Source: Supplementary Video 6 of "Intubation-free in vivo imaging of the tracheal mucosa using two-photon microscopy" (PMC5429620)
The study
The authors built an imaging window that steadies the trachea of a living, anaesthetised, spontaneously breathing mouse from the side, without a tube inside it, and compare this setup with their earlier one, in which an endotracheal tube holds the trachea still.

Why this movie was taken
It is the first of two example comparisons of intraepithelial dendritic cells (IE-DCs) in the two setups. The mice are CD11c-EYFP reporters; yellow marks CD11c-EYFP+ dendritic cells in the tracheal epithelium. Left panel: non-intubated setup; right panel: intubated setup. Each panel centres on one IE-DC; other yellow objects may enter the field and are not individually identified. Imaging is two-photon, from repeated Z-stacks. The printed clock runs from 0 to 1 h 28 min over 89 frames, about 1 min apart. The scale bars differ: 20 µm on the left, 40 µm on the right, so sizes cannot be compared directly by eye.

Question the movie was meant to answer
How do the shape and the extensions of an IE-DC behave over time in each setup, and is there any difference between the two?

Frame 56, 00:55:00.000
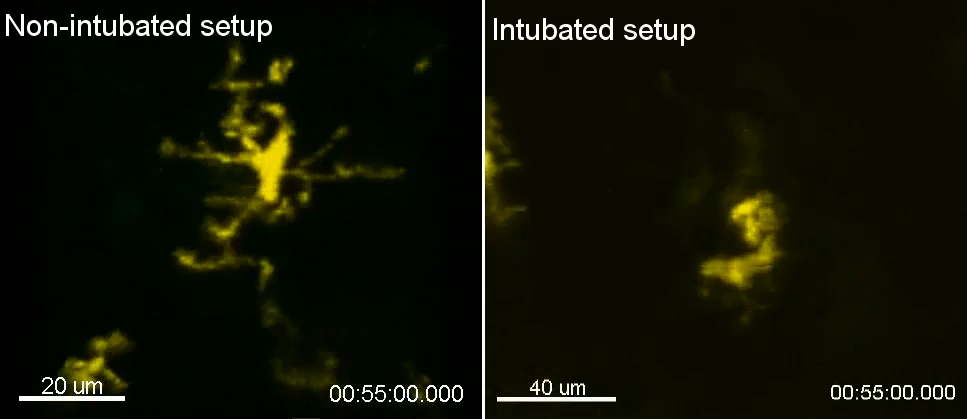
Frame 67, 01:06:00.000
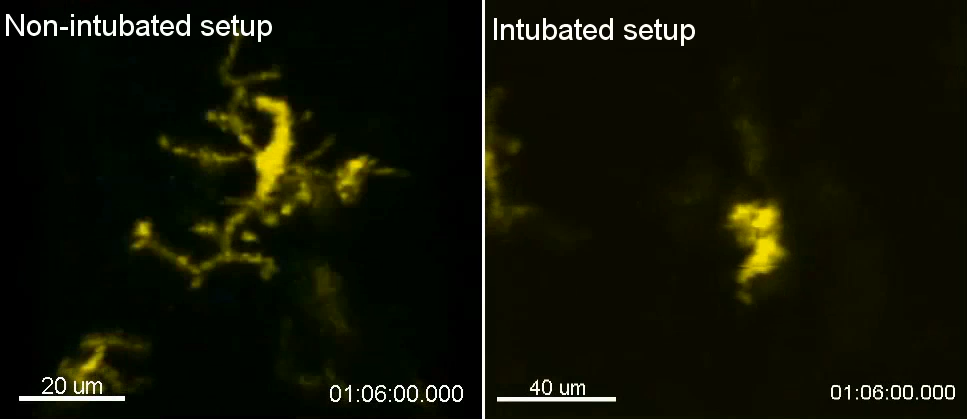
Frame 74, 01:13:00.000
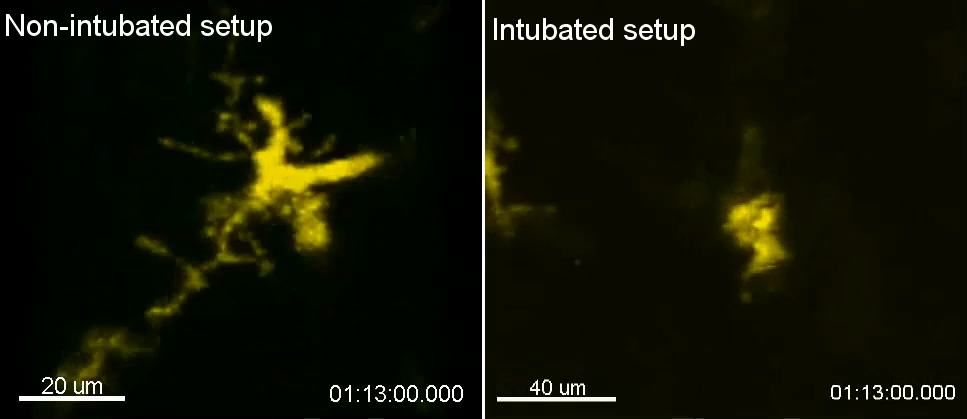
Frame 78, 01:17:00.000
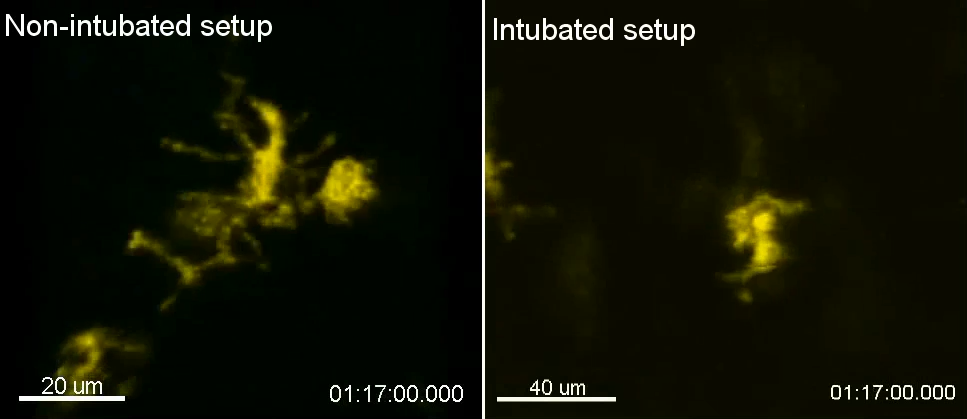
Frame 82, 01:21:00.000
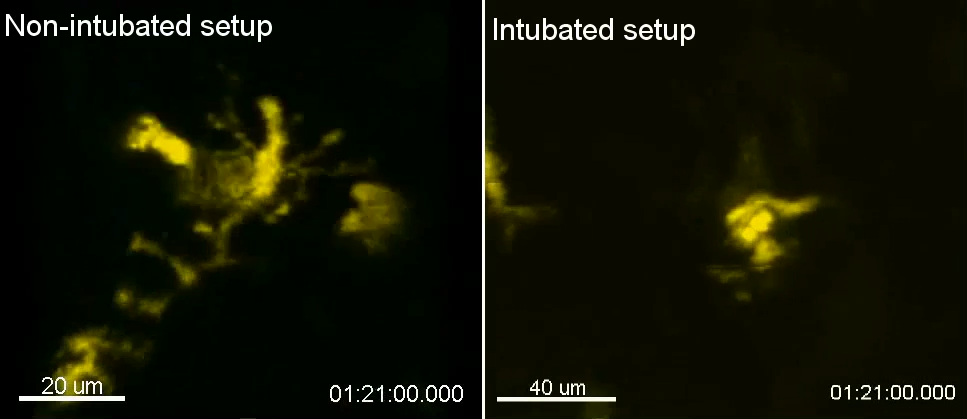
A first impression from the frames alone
A ramified IE-DC compacts within about 15 minutes, then protrudes again. Seen: after about 50 min of ordinary remodelling, the cell loses its long dendrite from the tip between 0:52 and 0:55. It folds into a bright compact form by about 1:06, sends out a new upper process from about 1:15 to 1:17, and keeps it to 1:28. Known: dendritic cells can shed dendrites on activation or before migrating, and under stress. Inference: this looks like a switch of state rather than routine branch turnover, and the later protrusion argues against simple death. Tube pressure, light damage, local injury or physiological activation could each be the trigger. With one cell per setup and a delayed onset, the tube cannot be named as the cause.

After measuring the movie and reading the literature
Branched airway immune cell collapses, then re-extends slightly
In a mouse with a breathing tube, one star-shaped immune cell in the windpipe lining lost its last long arm in about three minutes and became compact, then about 20 minutes later put out a short new arm; the authors already report the pulling-in and rounding, and this one cell cannot show the cause.

Airway intraepithelial dendritic cells normally extend and withdraw arms. In the intubated mouse of this movie, one cell (1 of 1 in that panel) ends up compact. The first reader's sequence is there in the pixels.

The last long arm shortens from its tip and is gone between 0:52 and 0:55, about 32 µm in three minutes. The outline then stays compact. From about 1:15 to 1:19 a new process of about 10 µm emerges and stays to 1:28. The reach of the cell falls from 36 to 27 to 18 µm over the three thirds of the movie at a low threshold. Signal also shifts about 10 µm toward a former arm, but without a nucleus I cannot say the body moved.

Several measurements go against a strong reading. At high thresholds the collapse is absent: thin arms are lost, while the bright core keeps its size. Solidity is as high in some non-intubated cells, and drops in reach as large occur in the Video 7 intubated cell and in one non-intubated Video 4 cell, possibly through merging. The signal in the cell box rises by about a quarter at frame 53 with a flat background, so a focus change or an overlying cell is not excluded. Dark holes, expected for engulfment, are small and do not persist.

Does it repeat? By eye, 0 of 3 other intubated cells show the whole sequence; one of them, in Video 7, loses arms gradually, and two in Video 5 are followed for only half an hour. None of the non-intubated cells shows it, but three Video 4 cells fade late, so late arm loss there is hard to judge.

The paper already states the main event: intubated cells 'pulled back' extensions and became 'rounded-up', and the legend asks viewers to note it. Its Fig. 2h compares only 0 and 90 min, with a non-significant change. I found no mention of the timing or the later arm. Rounding with dendrite loss is known in Langerhans cells and in corneal dendritic cells in inflammation.

The observation is confirmed for one cell. 'Switch of state' is only partly supported, because a fast last step follows a long decline. The later arm argues against simple death but does not show recovery. Cause and mechanism are untested. What is left as new is a detail of timing and a short re-extension in one cell.

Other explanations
1. Body or cytoplasm moves along the upturned arm instead of rounding in place (about 30%; compatible with the best account). For: upper-lobe share and centroid. Against: fixed boxes in one projection, no nucleus. 2. Contact with or engulfment of another cell (about 10%). For: dim object beside that arm from about frame 36 and a cup-like outline at frames 52-55. Against: dark-hole test weak, holes in only 5 of 20 frames (46-65), 1-57 px, not persistent; blob intensity falls only from 34 to about 20. 3. Second bright cell overlies the first (about 15%, raised). For: signal rises about 25% from frame 52 to 53 and about 48% to frame 61 against flat background. Against: same level was seen at frames 46-47; the lobe looks continuous with the right arm in the frames I viewed. 4. Focus or z change (about 15%, raised). For: the same brightness change, faint patches where the arm was, no depth channel. Against: ordered tip-to-base loss, neighbour and stub still visible. 5. Photodamage or early death (about 15%). For: late rounding under imaging. Against: re-extension. Three non-intubated Video 4 cells (A, B, E) lose most of their signal and area late in a recording of similar length, which shows that fading or imaging stress can mimic arm loss; the Video 6 cell differs because its signal does not fall.

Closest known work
Nearest: PMC5429620 (opened, source): the same cell and movie, same retraction and rounding; left as new are only the roughly 3-min last step, the shift of signal toward one arm and the short later arm, in 1 cell. PMC7053491 (opened in passages): airway IE-DCs described as sessile, cup-like contact with CD11b+ phagocytes after fungal conidia; no live collapse found. PMC7227427 (opened in passages): intravital corneal DCs become rounder, smaller and faster in dry eye; population means, other tissue. PMC9555864 (opened in passages): human Langerhans cells retract dendrites and round up over hours ex vivo, with RTN1A antibody or some TLR agonists. PMC3458805 (opened in passages): airway DC motility in lung slices; no retraction course found. PMC12154774 (opened in passages): Langerhans cell activation before migration; morphology results not seen. PMC4366375 (abstract only): tracheal DCs migrate little.

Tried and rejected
Lateral drift as explanation (stub, to frame 78; neighbour). Spliced or repeated frames (pattern correlation 0.91-0.99, frames 41-89). Saturation (few pixels near maximum). Dropped: solidity as a specific marker of collapse (failed at threshold 96 and in controls); strict signal conservation (failed); my earlier statement that total signal does not jump (wrong); engulfment by dark holes (weak). Tip counts were too noisy. Tracking is limited in Video 7 right (59 of 89 frames; 89 of 89 with a wider window in a check, but merging is possible) and Video 4 cell E (77-87 of 99). One tracking script stopped at cell E with an error and was rerun in full.

